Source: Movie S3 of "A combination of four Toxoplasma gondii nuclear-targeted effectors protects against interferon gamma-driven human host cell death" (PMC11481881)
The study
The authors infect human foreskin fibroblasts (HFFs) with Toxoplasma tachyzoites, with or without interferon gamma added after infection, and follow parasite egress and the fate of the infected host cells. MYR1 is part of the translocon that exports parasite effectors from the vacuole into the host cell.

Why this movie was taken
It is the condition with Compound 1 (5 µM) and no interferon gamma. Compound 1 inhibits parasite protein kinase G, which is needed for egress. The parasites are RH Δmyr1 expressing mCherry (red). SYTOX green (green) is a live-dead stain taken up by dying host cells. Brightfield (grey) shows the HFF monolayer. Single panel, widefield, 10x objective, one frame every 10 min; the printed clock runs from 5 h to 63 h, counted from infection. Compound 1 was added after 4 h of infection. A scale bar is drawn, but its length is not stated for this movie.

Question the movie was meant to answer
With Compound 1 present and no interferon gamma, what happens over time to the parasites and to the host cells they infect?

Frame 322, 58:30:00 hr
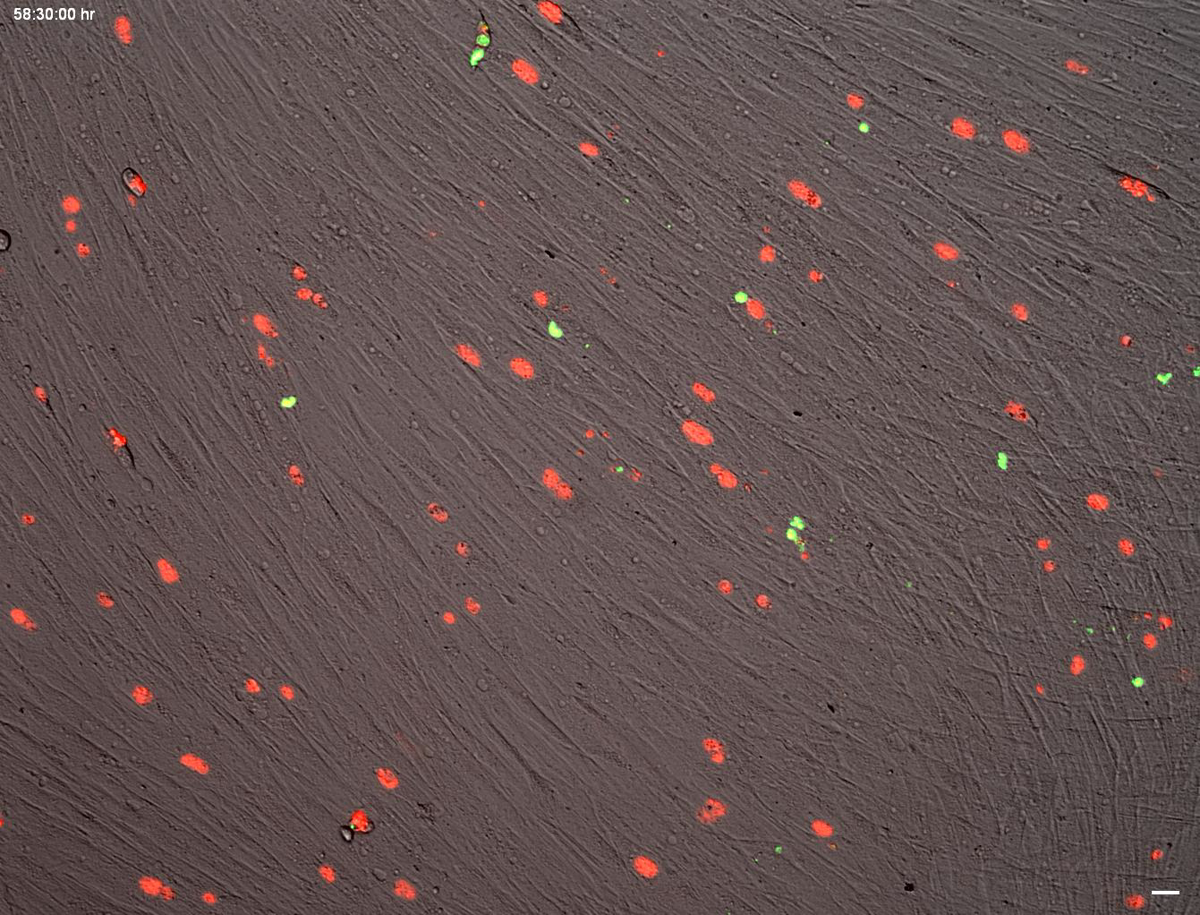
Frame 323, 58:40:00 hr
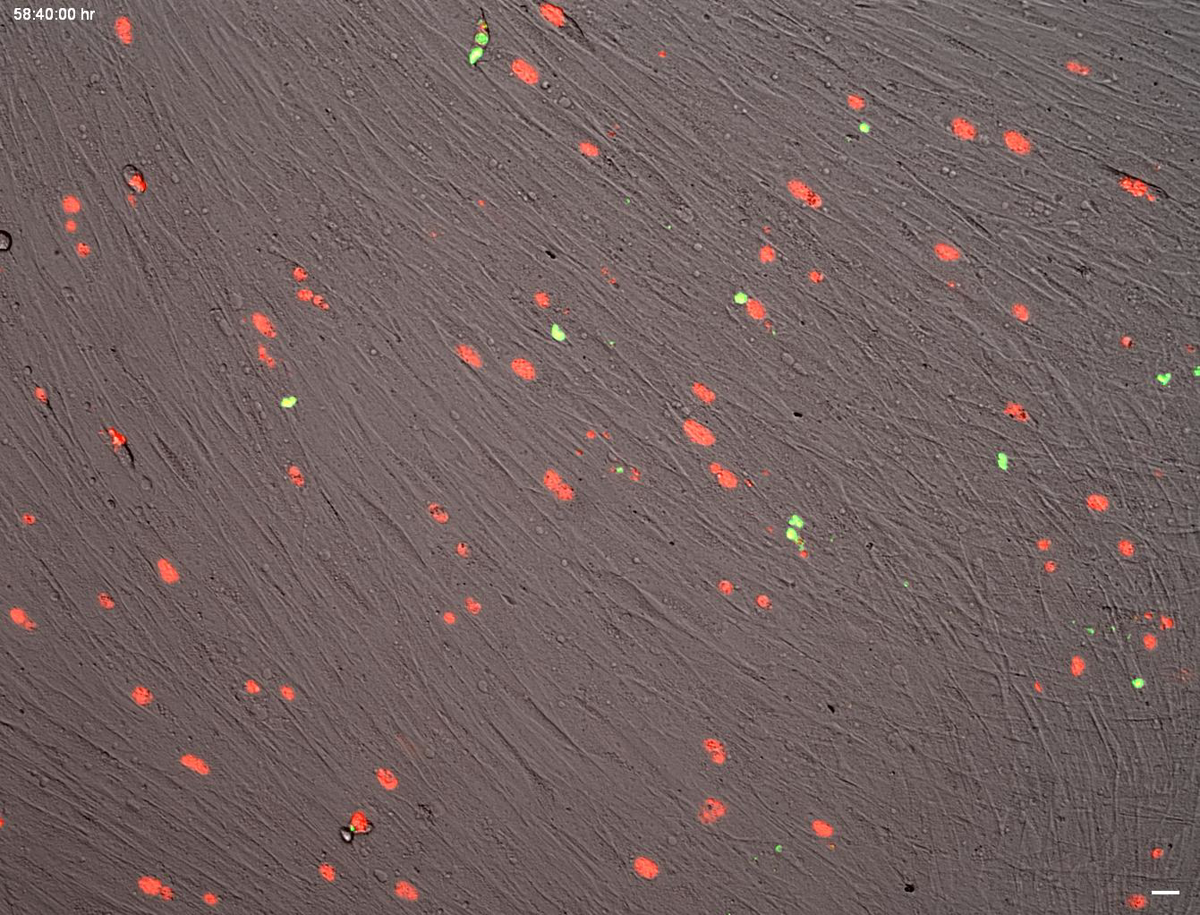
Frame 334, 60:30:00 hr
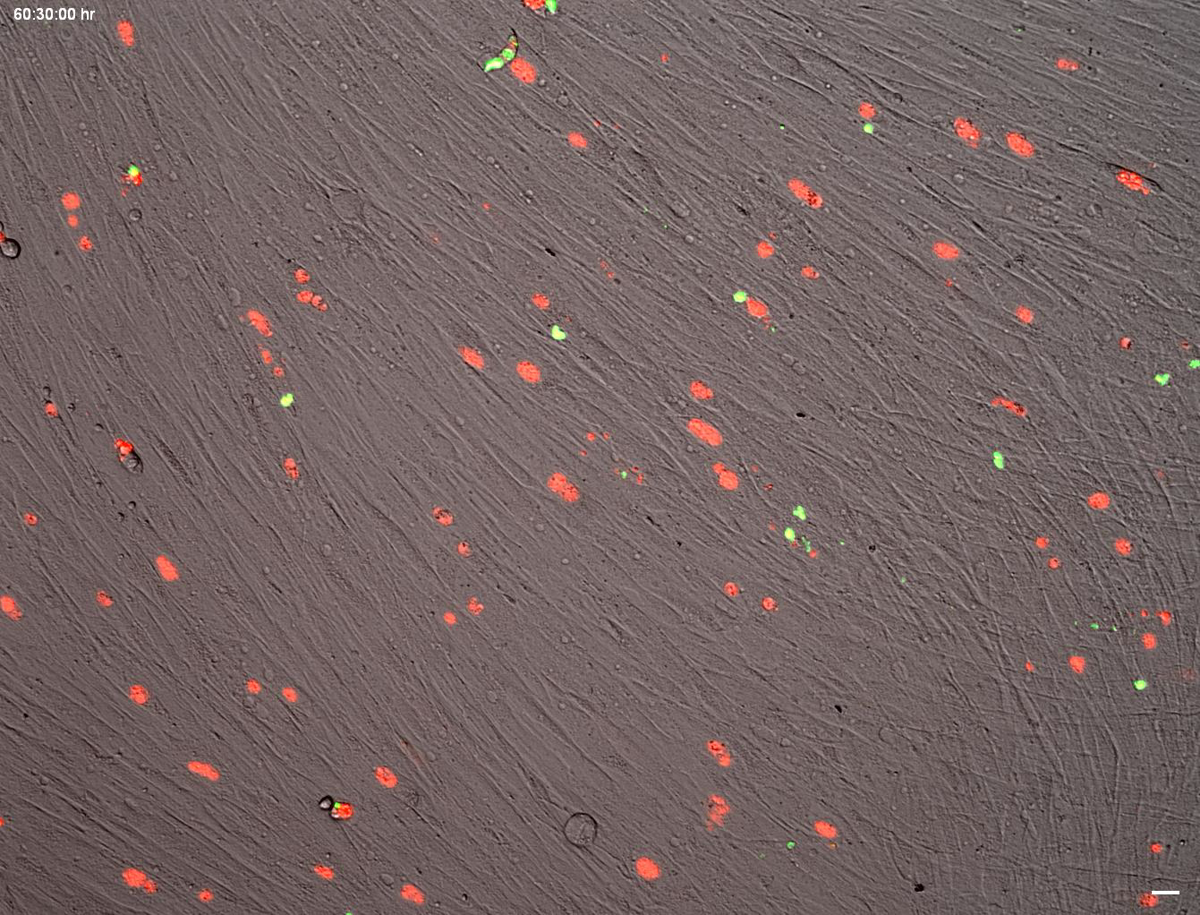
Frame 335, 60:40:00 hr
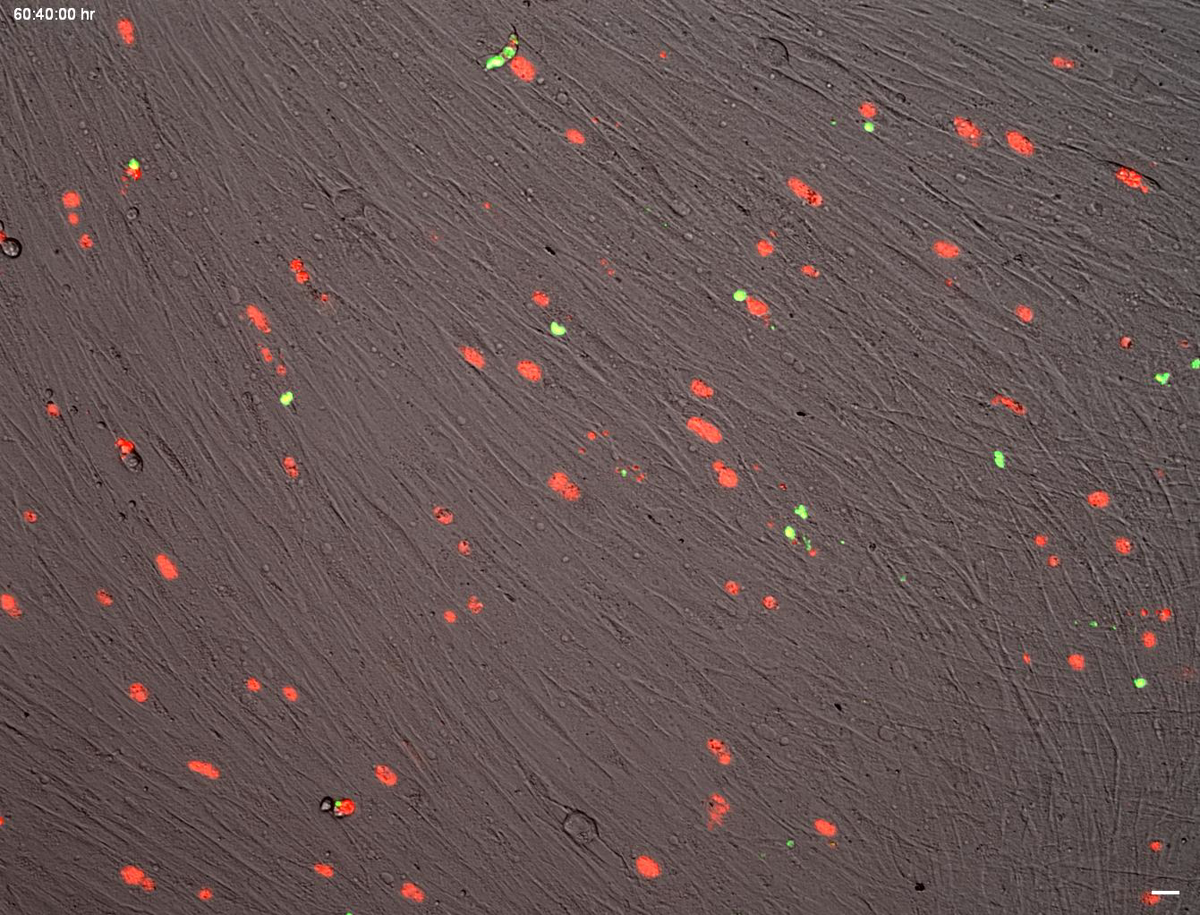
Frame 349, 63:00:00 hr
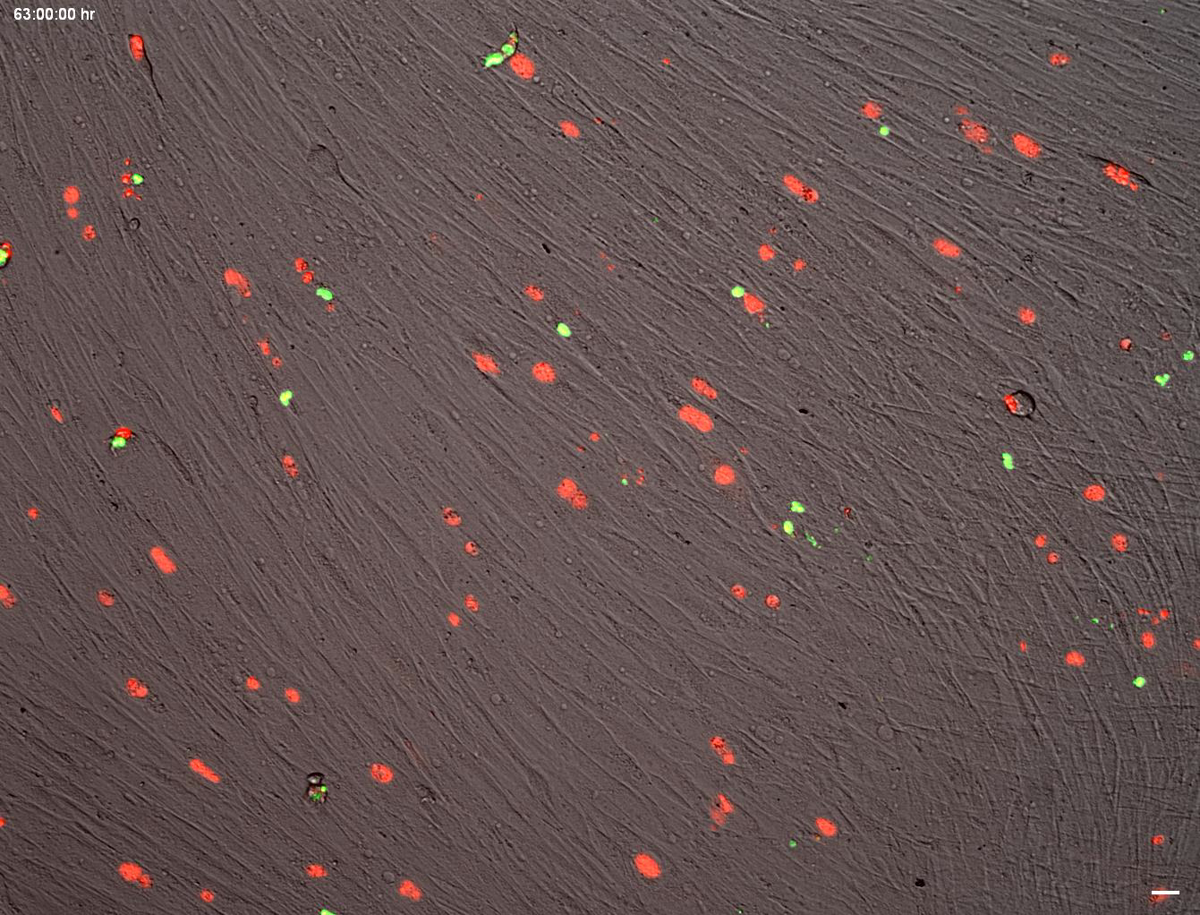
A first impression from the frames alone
Parasite mCherry fills a ballooned host before SYTOX enters, so the brood may break open before the host does. In the frames, the outermost brood loses most of its mCherry between 60:30 and 60:40. A pale swollen outline then holds a faint mCherry haze with no SYTOX. A nucleus-like SYTOX body appears beside it only at 61:00. If the haze is soluble parasite mCherry, then the parasite and vacuole membranes failed while the host membrane still kept a protein in and a small dye out. That order is the reverse of host death followed by loss of the parasites. Swelling while SYTOX is excluded also argues against large dye-permeable pores as the first step (inference). Release of parasite contents could itself be what kills the host.

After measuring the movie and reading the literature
Parasite red protein spreads before host death dye
In one infected fibroblast, and less certainly in a few others in the same movie, a parasite vacuole disappears and a faint red haze appears before a death dye marks the host cell, but whether the burst or the host's collapse came first could not be told.

What cannot be settled comes first. This file has no host marker, no vacuole-membrane marker and no raw channels, and frames are 10 min apart. So membrane failure, retention of protein by the host, and cause are untested.

What is seen: at 60:30 a fibroblast holds four red bodies. One, C, had been lucent for hours. At 60:40 C is gone, the host has retracted, and a red haze spreads 15-18 px from the remnant, much wider than the halo of a brighter intact vacuole. At 60:50 the remnant is out of focus, and the haze beyond 9 px can hardly be told from that at 61:00. The haze is thus secure in one frame. No green is detected at 60:40 or 60:50; a nucleus turns faintly green at 61:00 and bright by 61:20. Brightfield steps down at the same frame as the burst, but the red-blue background does not change. Less than half of C's red is recovered as haze.

Other cells give mixed support. Of 13 SYTOX onsets viewed, haze came first in two and probably in a third; eight had compact vacuoles, one lost its vacuole as green appeared, and one was unusable. In the second clear case, (786,62), the vacuole vanishes at 37:20-37:30 and a red-tinted cell at that place dies near 49:00, but the haze between is at the detection limit, so 11.5 h depends on an inferred identity. In the probable case, (538,347), the green nucleus is about 45 px from the lost vacuole. A further vacuole, (535,709), turns diffuse with no SYTOX seen to frame 150, but its box has unresolved signal. At (462,485) red loss and green come together. None of the three other movies gave a clear example, though weak haze may be hidden there.

The interpretation is partly supported. Parasite protein probably reached this host before dye was detectable. But collapse of the host and loss of C share one interval, so a failing host may have broken a weakened vacuole. Killing by parasite contents is not shown.

The paper reports rupture before SYTOX for egress, and shows intact vacuoles for Compound 1 alone. The nearest opened paper, PMC2629126, shows vacuole rupture, parasite permeability, then host necrosis in IFN-gamma-treated mouse cells. Only the setting is new: human fibroblasts, no IFN-gamma, egress blocked.

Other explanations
1. The host begins to die first (contraction, detachment) and breaks a weakened vacuole before becoming dye-permeable. For: retraction and burst share one interval; a brightfield blister also accompanies case 2; rounding before SYTOX with intact vacuoles is common. Against: case 3 shows no collapse in its strip. About 60% as trigger here; it keeps the order, removes the cause.
2. Out-of-focus brood. For: D blurred at 336 and the 336 haze is not separable from it. Against: widest haze is at 335, when D is fairly sharp; C does not return at 337-349. About 18%.
3. Dye entered with or before the release but below detection. For: SYTOX brightens only on nucleic acid; 10-min frames; two other sites show simultaneous change. Against: no excess green at 335. About 20%.
4. Brightness-step or compression artefact. Against: background R-B unchanged, signal local. About 5%.
5. Live egress. Against: no scattered single parasites; Compound 1 present. Under 3%.

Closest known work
PMC2629126 (opened, passages), nearest: in IFN-gamma-induced mouse fibroblasts with ME49 the vacuole ruptures, the parasite becomes permeable 20-40 min later, and the host dies by necrosis about an hour after. Same: parasite and vacuole fail before the host membrane. Differs: IFN-gamma and IRG proteins, mouse cells, host marker entering the parasite. What is left as new is only the setting: human fibroblasts, no IFN-gamma, RH delta-myr1, egress blocked, and parasite protein seen outside the vacuole.
PMC11481881 (source, opened): rupture before SYTOX, by egress.
PMC6974569 (opened, passages): mouse mGBP7; the passages returned showed no parasite protein leak.
PMC4786432 and PMC6600649 (abstracts only): GBP attack on parasites or macrophage death. Searches covered titles and abstracts only.

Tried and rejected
Brightness-step artefact: background R-B constant. Halo of an intact vacuole: rejected for frame 335 only. Hidden SYTOX: no excess at 335. Vacuole-loss scan: 26 hits in the main movie, only some viewed; it scored case 1 at 0.01 and case 3 at 0.08, so it gives no rate and does not itself support those cases. (462,485): red loss and green together, against the order. (388,675) and (408,753): dim spots with coarse chroma blocks, not claimed. Whole-cluster red loss of 39%: dropped, box contaminated. Case 1's large-box trace: dropped, a bright vacuole enters that box. Case 3: compact red reappears in its box at frames 54-60 (up to 1,144); a neighbour at the edge is likely but was not checked, and the weak-red baseline there stays high to 150.

